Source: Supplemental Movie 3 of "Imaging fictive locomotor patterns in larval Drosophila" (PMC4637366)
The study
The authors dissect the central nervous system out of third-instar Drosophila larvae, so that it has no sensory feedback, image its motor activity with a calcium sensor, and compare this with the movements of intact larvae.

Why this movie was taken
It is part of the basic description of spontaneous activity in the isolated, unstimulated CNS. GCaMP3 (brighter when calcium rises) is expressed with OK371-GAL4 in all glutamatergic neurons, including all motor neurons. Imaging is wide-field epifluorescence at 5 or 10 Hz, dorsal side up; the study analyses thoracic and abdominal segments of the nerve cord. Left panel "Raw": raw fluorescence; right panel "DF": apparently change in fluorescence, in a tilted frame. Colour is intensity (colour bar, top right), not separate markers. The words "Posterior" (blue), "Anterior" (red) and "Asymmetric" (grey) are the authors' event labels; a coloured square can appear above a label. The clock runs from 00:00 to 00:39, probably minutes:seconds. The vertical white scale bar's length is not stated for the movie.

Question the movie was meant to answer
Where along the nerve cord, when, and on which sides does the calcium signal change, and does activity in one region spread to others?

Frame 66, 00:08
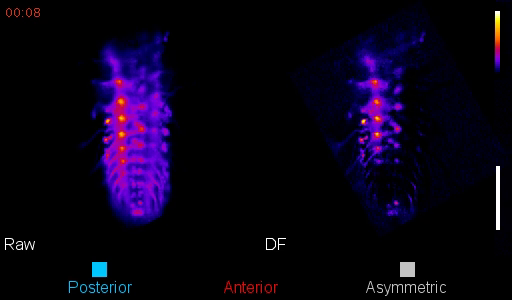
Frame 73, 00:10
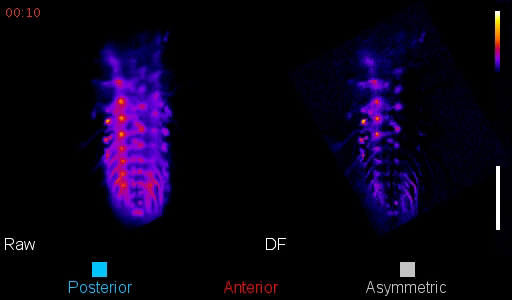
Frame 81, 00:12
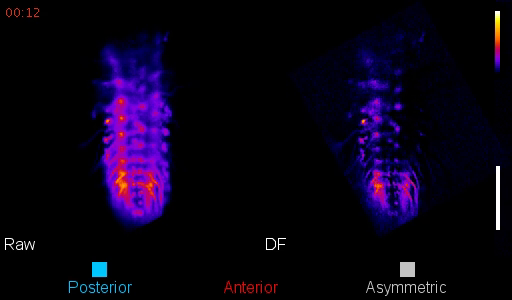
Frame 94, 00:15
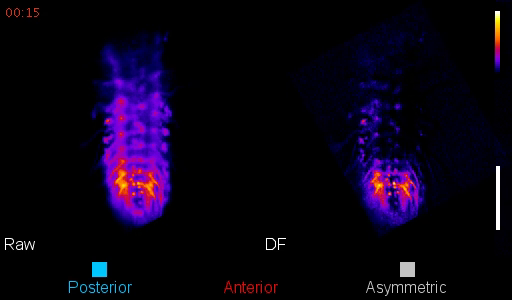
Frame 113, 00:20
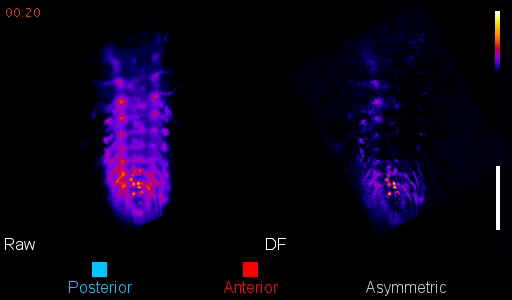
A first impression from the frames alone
Tip cluster starts the first tail burst but is missing from the second. In the frames, a small midline cluster at the extreme tip lights up alone near frame 63, before the posterior neuropil. It weakens as the neuropil rises (frames 66-76). The second burst starts around frames 126-135 with no such flare, and the same place stays a dark pocket in the change signal through frames 149-171, although the segments just ahead are at least as active. The same local burst can therefore apparently be entered in two ways. My inference is that the tip neurons are an optional trigger, perhaps linked to the preceding one-sided event, or terminal-segment neurons with an unrelated output that happened to fire then.

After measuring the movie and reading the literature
Nerve-cord tip cells flash mostly during forward waves
In recordings of isolated fly-larva nervous systems, a few midline cells at the tip of the nerve cord flashed in 7 of 8 forward waves and none of 7 backward waves, but came just before only 2 of 8 tail bursts, so they are not a required trigger for those bursts.

Missing tests first: no manipulation, cell identification or long recording is available, so whether these cells cause anything is untested.

The observation holds. In S3 midline spots at the tip of the nerve cord brighten from frame 60, about 1.5 s before the A7/8 neuropil (frame 66). The second tail burst rises from about frame 131 with no step (1.2 MAD against 11.5). Injected flares were found in 32 of 32 starts at full size, 26 of 32 at half and 0 of 32 at a third, so a small second flare could be missed. Drift is at most 0.2 pixel. Only the right spot fades; the pair stays raised. The dark pocket is relative, no dimmer than in the first burst.

The interpretation of the cells as a trigger is not supported. Over S1, S2 and S3, 2 of 8 tail-burst onsets have a flare in the 4 s before, and 2 of 8 flares are followed by a full tail burst. In S1 the flares fall at the end of the A7/8 burst, as activity moves forward. Instead, in S1 and S2, 7 of 8 forward waves carry a flare and 0 of 7 backward waves do. In the paper, forward waves persist in most preparations after the last segments are cut away, although its text and Fig. 6E label the cut differently.

Counting against my reading: the S3 flare has no forward wave; one S2 forward wave has no flare; one flare sits on a weak forward wave scored from the kymograph; the flare comes at burst end in S1 but after the wave has passed mid-cord in S2; a small neuropil bump accompanies the first S2 flare; the last S1 backward wave is cut short by the clip's end; S1 was sampled every 0.7 s; spots were not chosen blind. There are probably three animals, in clips chosen by the authors, and S1 supplies 5 of the 7 positives from one regular rhythm.

My explanation, inferred, is a separate terminal-segment output loosely linked to the forward program (0.55). An independent rhythm is the main rival (0.25). Hindgut and anal-sphincter motor neurons are candidates, since they are glutamatergic, lie in the terminal segments, and HGN1 bursts in dissected cords; nothing here identifies the cells.

The source paper measures lateral spots (Figs 2-4) and neither mentions nor plots the midline tip. Direction-specific single cells are known from whole-CNS imaging. What is left as new is the timing of this cluster, in the movies counted.

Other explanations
(1) Optional trigger: for, S3 burst 1 and S2 336 before a burst rising from about 341-345; against, 6 of 8 tail bursts begin without a flare, S1 flares come at burst end, and A7-A9 removal left forward waves. An occasional contribution is not excluded: about 0.1. (2) Oscillator independent of locomotion, such as a defecation rhythm: for, S3 fires with no wave, HGN1 neurons oscillate in dissected cords; against, 5 of 5 locking in S1 and 0 of 7 backward waves. But S1's waves are themselves regular (about 28 s), so locking in one preparation is weak evidence: about 0.25. (3) Linked to one-sided anterior activity: S3 fits; S2 is labelled asymmetric for much of its length, so its fit means little; S1 shows small, inconsistent T2/T3 bumps near flares: about 0.1. (4) Second flare hidden: full size excluded, one-third size not: about 0.1. (5) Drift, focus or colour artefact: about 0.02.

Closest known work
Nearest: PMC4244571 (passages opened): glutamatergic PDF and HGN1 motor neurons in the terminal VNC drive hindgut and anal sphincter; HGN1 shows periodic calcium and burst firing in dissected VNC. Same: region, transmitter, rhythmic bursts in isolation. Differs: no comparison with forward and backward fictive waves in the passages read. PMC4918770 (passages opened): single somas with wave-direction-specific timing in the isolated CNS; same kind of finding, no terminal midline cluster in the passages read. PMC12088524 and PMC9018013 (passages opened): posterior bursts and A8 traces in segment ROIs, no tip cells in the passages read. Left as new: only the timing of a terminal midline cluster relative to forward waves, 7 of 8 against 0 of 7.

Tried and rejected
Plain ROI traces were confounded by neuropil light; cell-minus-ring contrast and step scores replaced them. First S2 coordinates were on the wrong spot; moved after viewing crops. Tip spots in S1 and S2 were chosen after viewing, not blind. Link to thoracic bumps in S1: inconsistent, not adopted. My first report called the neuropil at S2's first flare flat; it has a small bump (0.298 to 0.311), so that flare is better described as followed by no full burst. It also called S2 flares close to noise; the same step test gives 10 MAD. In S2 raw signal, backward waves give steps of 4.2 and 4.0 MAD, which vanish in contrast (1.4 and 1.7 MAD), as spill-over would.

